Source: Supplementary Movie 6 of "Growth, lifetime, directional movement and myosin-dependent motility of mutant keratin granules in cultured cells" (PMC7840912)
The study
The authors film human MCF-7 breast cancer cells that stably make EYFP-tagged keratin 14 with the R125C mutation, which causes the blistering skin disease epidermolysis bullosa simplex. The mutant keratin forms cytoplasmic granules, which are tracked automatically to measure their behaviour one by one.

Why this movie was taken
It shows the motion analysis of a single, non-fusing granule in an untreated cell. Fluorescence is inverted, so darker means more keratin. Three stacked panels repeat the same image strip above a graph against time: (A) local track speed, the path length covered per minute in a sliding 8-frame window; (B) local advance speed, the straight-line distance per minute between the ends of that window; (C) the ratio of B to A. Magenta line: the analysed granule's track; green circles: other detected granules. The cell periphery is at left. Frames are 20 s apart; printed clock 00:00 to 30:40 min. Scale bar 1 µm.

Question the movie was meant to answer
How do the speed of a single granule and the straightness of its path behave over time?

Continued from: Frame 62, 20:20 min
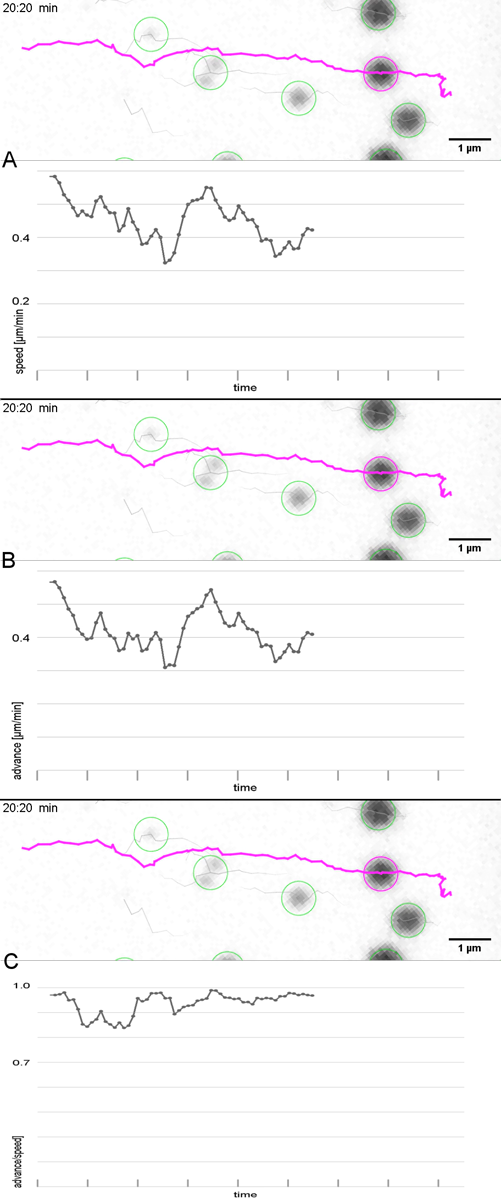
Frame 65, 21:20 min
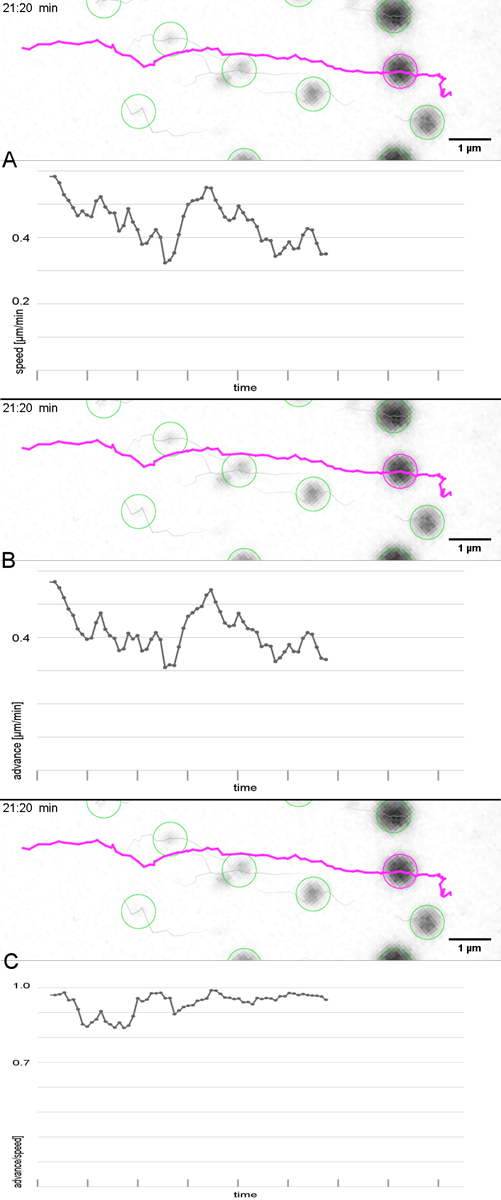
The cell briefly interrupts, then resumes, inward transport of the analysed granule. It hardly moves until 20:40, then advances about 0.2 µm in each of the next two 20 s steps, roughly 0.45 µm in all. Averaged over the window, path speed falls from about 0.42 to 0.35 µm/min and advance from 0.41 to 0.33. The ratio slips only to about 0.95, so the granule paused rather than wandered.

A dense neighbour on one side pauses too, but the one on the other side keeps moving. The hesitation may therefore reflect a local drop in flow or transient attachment, not a regional stop.

Nearer the periphery, the two young granules travel inward together: the leader moves at about 0.6 µm/min and its partner at about 0.4, so they stretch from about 0.45 to 0.5 µm apart but stay joined by a bridge of keratin signal. They have neither fused nor clearly parted. A very faint particle detected from 20:40 drifts inward, consistent with continued formation. The granule leading the analysed one dims by 21:20 while other dense granules stay strong, perhaps starting to disassemble, although a focus shift is possible.

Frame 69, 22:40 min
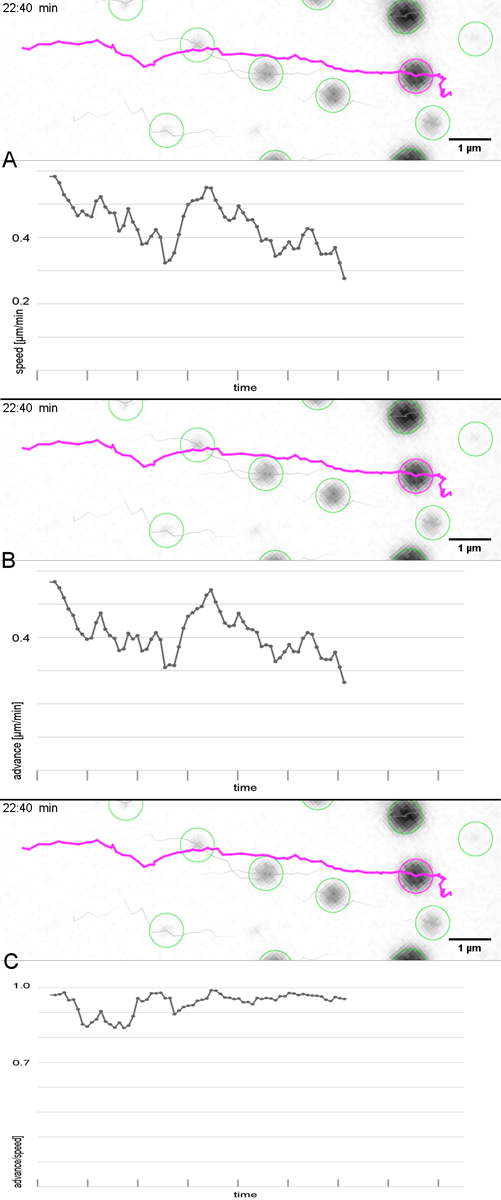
The cell's inward transport of the analysed granule weakens just before its final tangle, without yet becoming wandering. The granule covers about 0.35 µm. Path speed lifts briefly to 0.37 µm/min at 22:00, then drops to about 0.28, its slowest so far, and advance falls with it to about 0.26, so the ratio holds near 0.95. Its two dense neighbours move at a similar 0.2–0.25 µm/min, while granules behind still make 0.35–0.5. This suggests weaker flow, or more drag, in this deeper zone.

Behind it, the two bridged young granules draw together into one elongated body at 21:40 and a compact, denser granule by 22:20. This favours true fusion, after an earlier meeting that had ended in parting, so the same two granules can meet once without merging and merge the next time.

The granule leading the analysed one keeps dimming and barely moves while dense neighbours stay strong, strengthening the case for disassembly.

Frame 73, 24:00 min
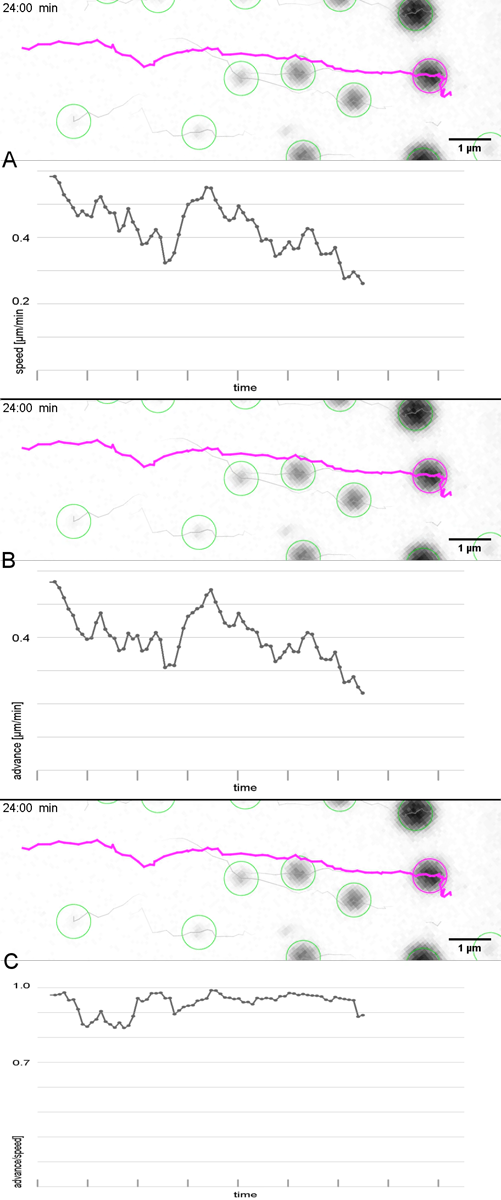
The cell slows the analysed granule further, bringing it to the threshold of the tangle. It covers about 0.35 µm, still inward: path speed hovers around 0.28–0.30 µm/min and ends near 0.26, while advance falls to about 0.23. The ratio drops from 0.95 to 0.88 at 23:40 although the granule has not yet turned. The averaging window probably includes upcoming steps, so this anticipates the loss of direction more than it shows wandering so far. Its keratin signal has levelled off after its long rise, so subunit gain and loss are now probably near balance.

The two densest neighbours manage only about 0.2–0.25 µm/min, whereas granules behind make 0.4–0.6 and one faint granule, swerving sideways, reaches about 0.95. This strengthens the case for a slow deeper zone, probably from weaker flow or more drag.

The dimming granule just ahead drops out of detection by 23:40, completing its gradual loss while dense neighbours stay strong; disassembly remains most likely. Another faint deep particle is lost by 23:20. Near the periphery, a new particle is detected from 23:40, consistent with continued granule formation.

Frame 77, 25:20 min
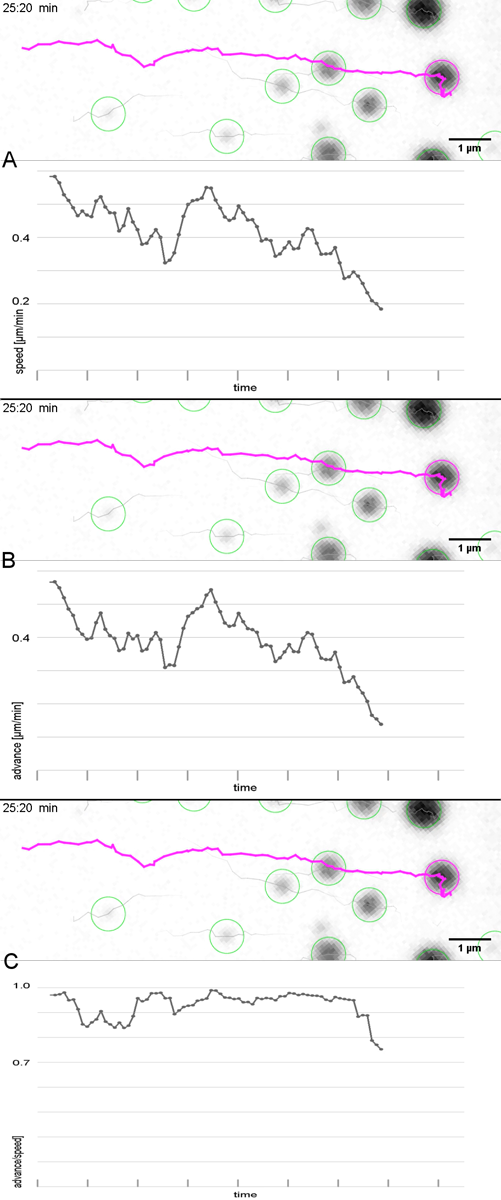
The cell delivers the analysed granule to the start of its tangle, where inward transport nearly stalls. It covers about 0.3 µm, mostly before 24:40, then makes almost no inward progress until 25:00 before shifting slightly inward and sideways. Path speed falls from about 0.26 to 0.18 µm/min and advance from 0.23 to 0.14, its lowest so far. The ratio drops from about 0.89 to 0.75, mainly by 24:40. Forward motion is therefore lost faster than total motion, although the averaging window probably still includes upcoming turns.

The two densest neighbours creep inward at about 0.15–0.2 µm/min, while granules behind mostly make 0.45–0.75. This supports a slow deeper zone, probably where actin flow weakens or the filament network adds drag; neither is labelled.

One faint particle without a detection circle still moves inward at about 0.6 µm/min, so earlier losses of detection alone were weak evidence of dissolution. No fusion is visible.

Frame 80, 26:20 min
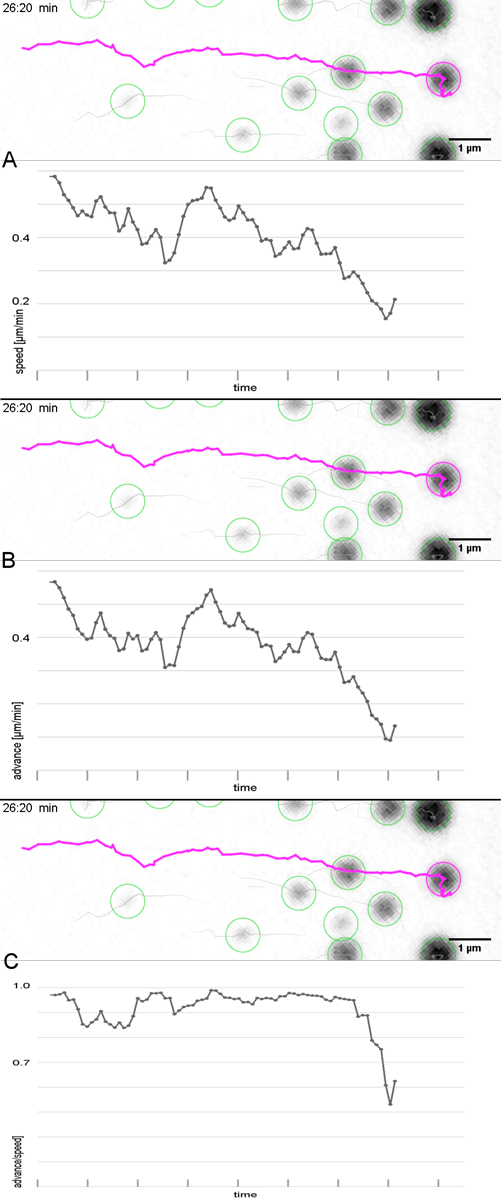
The cell has all but halted inward transport of the analysed granule and begins to take keratin away from it. The granule shifts by less than 0.1 µm in a minute, jittering in place and ending slightly sideways, onto the tangle. From 25:40 its keratin signal, level until now, falls in every frame and is about 15% below its peak by 26:20. The granule narrows rather than blurs and its neighbours do not dim with it, so subunit loss is more likely than a focus shift.

Path speed bottoms out near 0.15 µm/min and advance near 0.09. The ratio drops to about 0.53, its lowest so far, then recovers to 0.62 as both speeds rise. That upturn probably reflects the coming sideways steps within the averaging window. With steps this small, position error also inflates path length, so not all of the lost directness need be real wandering.

The two densest neighbours creep inward at about 0.2 µm/min while granules behind make 0.4–0.5, closing the gap. Transport therefore continues nearby, favouring weak flow, extra drag or tethering in this deeper zone over a cell-wide stop. The faint particle previously without a circle is detected at 26:20 after drifting inward, confirming that detection does not mark formation or dissolution reliably.

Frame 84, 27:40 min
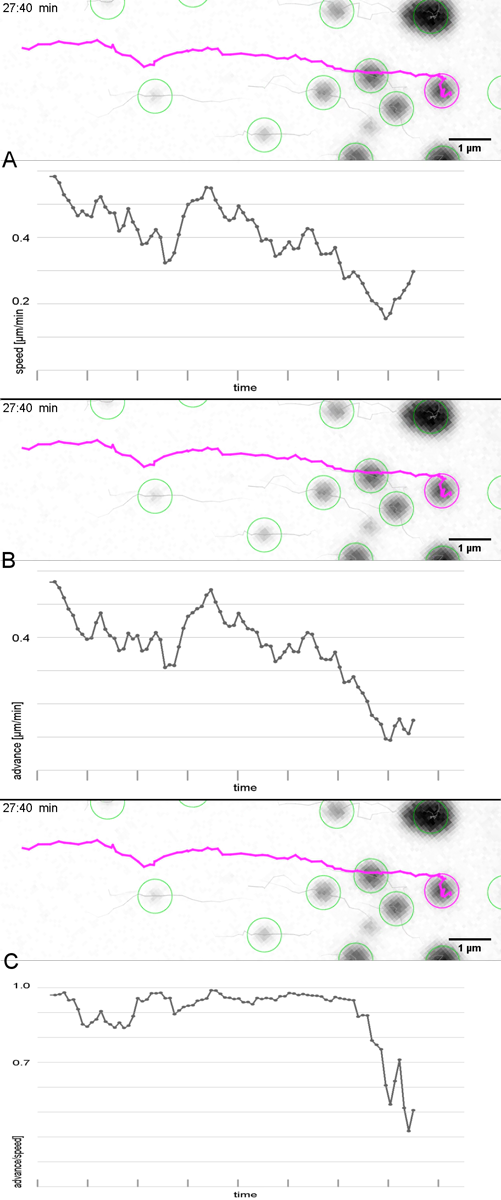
The cell no longer makes inward progress with the analysed granule, which now slips sideways through its tangle while losing keratin. It barely moves until 27:00, then shifts about 0.3 µm across its former route by 27:40. Path speed nearly doubles from its minimum, from about 0.15 to 0.30 µm/min, but advance stays near 0.11–0.15. The ratio jumps to about 0.7, then falls to a new low near 0.43 before ending around 0.5. Renewed motion is thus real but poorly directed, probably because the granule has uncoupled from the inward carrier or meets converging flows. Its signal keeps falling frame by frame, to about two thirds of its peak, and it narrows as it fades while granules behind hold or gain signal. This supports ongoing disassembly.

Granules behind still move inward at 0.4–0.5 µm/min, so transport persists nearby. One dense granule closes on the densest one, overlaps it at 27:20, and forms an elongated body by 27:40: probably early fusion, not yet rounded up. The faint particle flickers in and out of detection while moving inward, again showing that lost detection is not dissolution.

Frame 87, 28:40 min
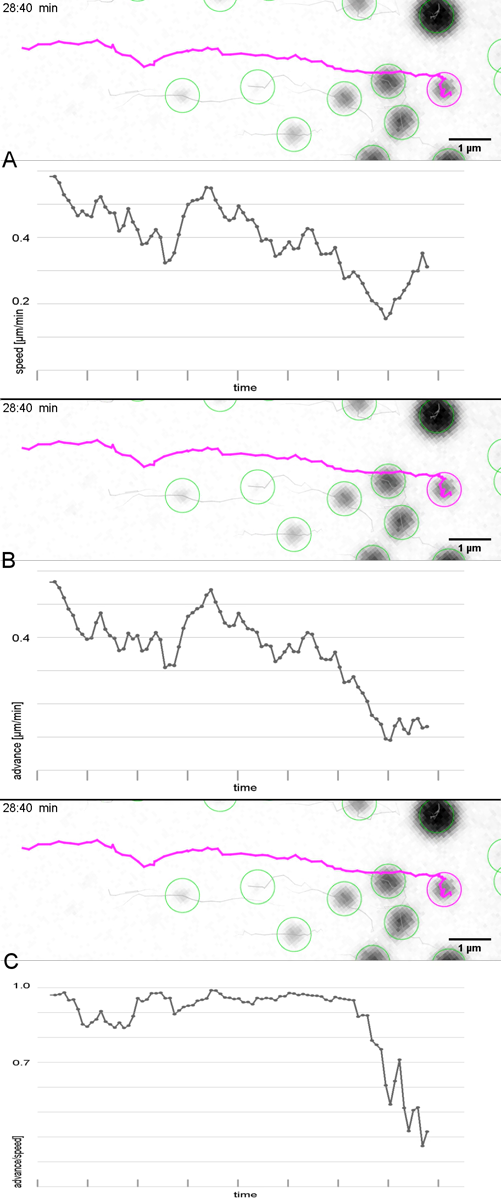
The cell now holds the analysed granule in place with no net inward transport: it shifts roughly 0.1 µm sideways by 28:00, then mostly back. Path speed rises from about 0.30 to 0.35 µm/min before easing to 0.31, while advance slips to about 0.13. The ratio therefore reaches a new low near 0.36, then about 0.42. Its steps largely cancel, as expected if it is tethered or caught between opposing forces. Its keratin signal keeps falling, to about 40% of its peak, while nearby dense granules stay strong. It also shrinks, where defocus should blur it wider, so subunit loss is the better reading.

Granules just behind still move inward at about 0.45 µm/min. The elongated densest body rounds up by 28:40, supporting fusion about a minute after overlap. The faint uncircled particle closes on a dense neighbour until 28:20. By 28:40 only one enlarged body remains, displaced toward the particle's former position, so fusion is more likely than dissolution.

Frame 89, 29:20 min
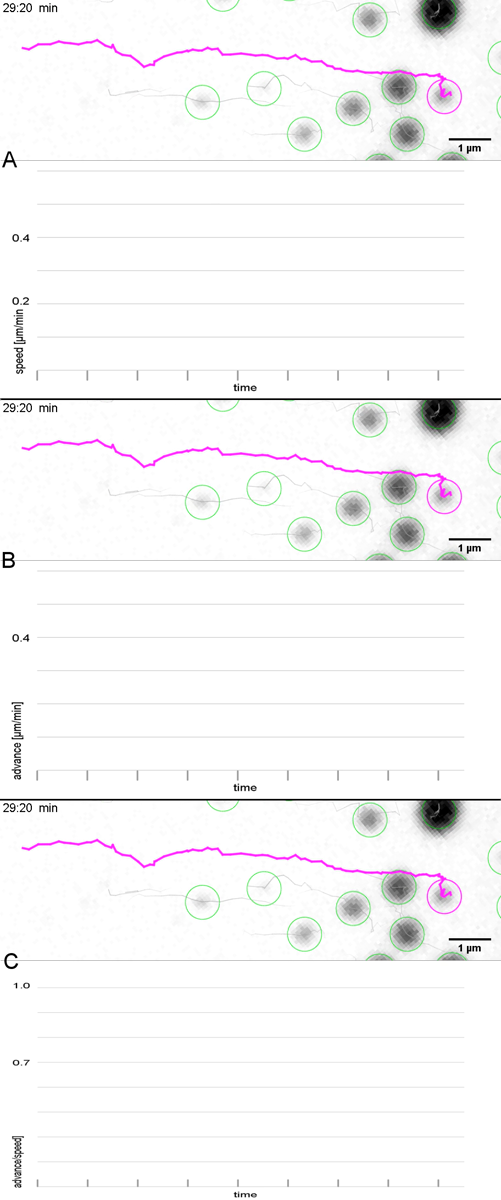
The cell still makes no inward progress with the analysed granule, which slips about 0.15 µm sideways by 29:00 and then stays nearly in place. Its keratin signal fades further while the dense granules just behind it stay strong, favouring continued subunit loss over general defocus. The graphs empty from 29:00 probably because an 8-frame window no longer fits before the track ends, so the missing values do not mean zero speed.

The three dense granules behind also shift sideways in the same direction while moving at about 0.4–0.5 µm/min overall. The densest granule moves slightly the opposite way and two fainter ones barely move sideways, so stage drift is unlikely. A shared local displacement, perhaps a turn in actin flow or a shift of the surrounding network, now seems likely. Firm tethering, which I suggested earlier, is therefore less convincing. The nearest follower closes to just over 1 µm without contact, so the analysed granule remains non-fusing.

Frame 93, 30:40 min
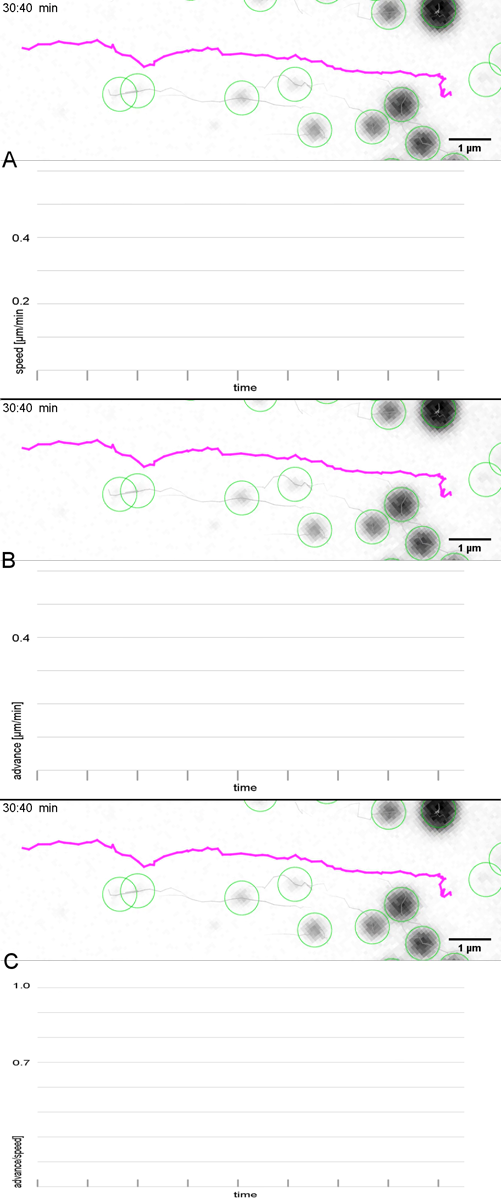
The cell finally loses the analysed granule, most likely by disassembling it into soluble mutant keratin. Its signal drops at 29:40, is almost gone at 30:00, its last detection, and is absent afterwards. The dense granules just behind stay strong, so general defocus is unlikely. It faded steadily over more than four minutes without contacting another granule, which rules out visible fusion as its end. Because it shrank back to the narrow width of its youth instead of blurring, a local focus shift is also unlikely, though not excluded.

The three nearest followers keep swerving sideways, in the same overall direction as the analysed granule's final tangle. The denser leader stops advancing and moves about 0.4 µm sideways. A peripheral follower still moves mostly inward. This strengthens the idea that the carrier turns locally in this deeper zone.

New faint particles are detected near the periphery from 29:40, consistent with continued formation. Overall, this granule travelled directly at varying speed for about 24 min, then stalled, lost direction and faded: most of its path was transport, not wandering.

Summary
MCF-7 cells turn over K14-R125C keratin granules as they carry them inward. Faint granules are detected near the periphery, drift inward, gain or lose keratin, sometimes fuse, and may disappear. Other studies attribute most of this drift to actin, which is not labelled here: in keratinocytes with a different mutation at the same residue, blocking actin almost stops the inward drift (PMC7177522).

The analysed granule is first detected at 00:20, almost too faint to see. The cell carries it inward for about 24 min, slowing it until about 10:00 and speeding it up to about 13:00. Its keratin signal strengthens many-fold without visible fusion, suggesting subunit addition, and levels off at about 22:00–25:20. After about 20:00 transport weakens, and from about 24:40 to 27:00 the granule hardly moves. Its signal falls steadily from 25:40, it slips sideways after 27:00, and it is last detected at 30:00. Disassembly is likely because it narrows as it fades while nearby dense granules stay strong.

Meanwhile, other granules probably fuse (07:20–09:40, 13:20–14:20, 21:40–22:20, 27:20–28:40), several fade, and faint new particles are still detected near the periphery.

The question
The movie answers this clearly for one granule, but cannot show how typical it is. Path speed varies: about 0.58 µm/min at first, 0.32 near 10:00, 0.55 at 13:00, 0.15 near 25:40, then 0.35 by about 28:20. Advance follows it until about 23:00, so the ratio stays at about 0.84–0.99: pace changes, direction mostly does not (10:40, 19:00). Advance then falls further than speed, and the ratio drops to 0.75 by 25:20 and about 0.36 near 28:20. The late rise in speed is therefore poorly directed. The window is centred, so each value blends 80 s before and after it, and position error lowers the ratio when steps are small. The blank graphs at 30:40 do not mean zero speed. This movie does not test the cause; companion recordings report about a quarter lower granule speed after a myosin inhibitor.

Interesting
1. Keratin gain levels off as the granule slows (22:00–25:20), and steady loss begins at 25:40, within about a minute of the stall. Arrival in a deeper zone might end growth and promote disassembly, or both might simply reflect position or age. Confidence is high for the order, low for causation. Track many granules through focal stacks, aligning intensity to the stall.

2. Following granules swerve the same way as the analysed one (29:20–30:40), while others nearby do not. Actin flow may turn or weaken locally. I am moderately confident in the shared motion, less so in its cause. Image actin and granules together, then perturb actin flow and myosin separately.

3. Merged granules round up within one to two minutes (08:00–09:40), yet the same two young granules come within about 0.45 µm at 15:20, part, meet again at 20:20 and fuse only by 22:20. Mutant keratin may be a deformable, condensate-like material whose surface or contact time controls fusion. Confidence is moderate for rounding, low for the material state, since contact cannot be resolved at this scale. Bleach half a granule and measure recovery, and image contacts in three dimensions.

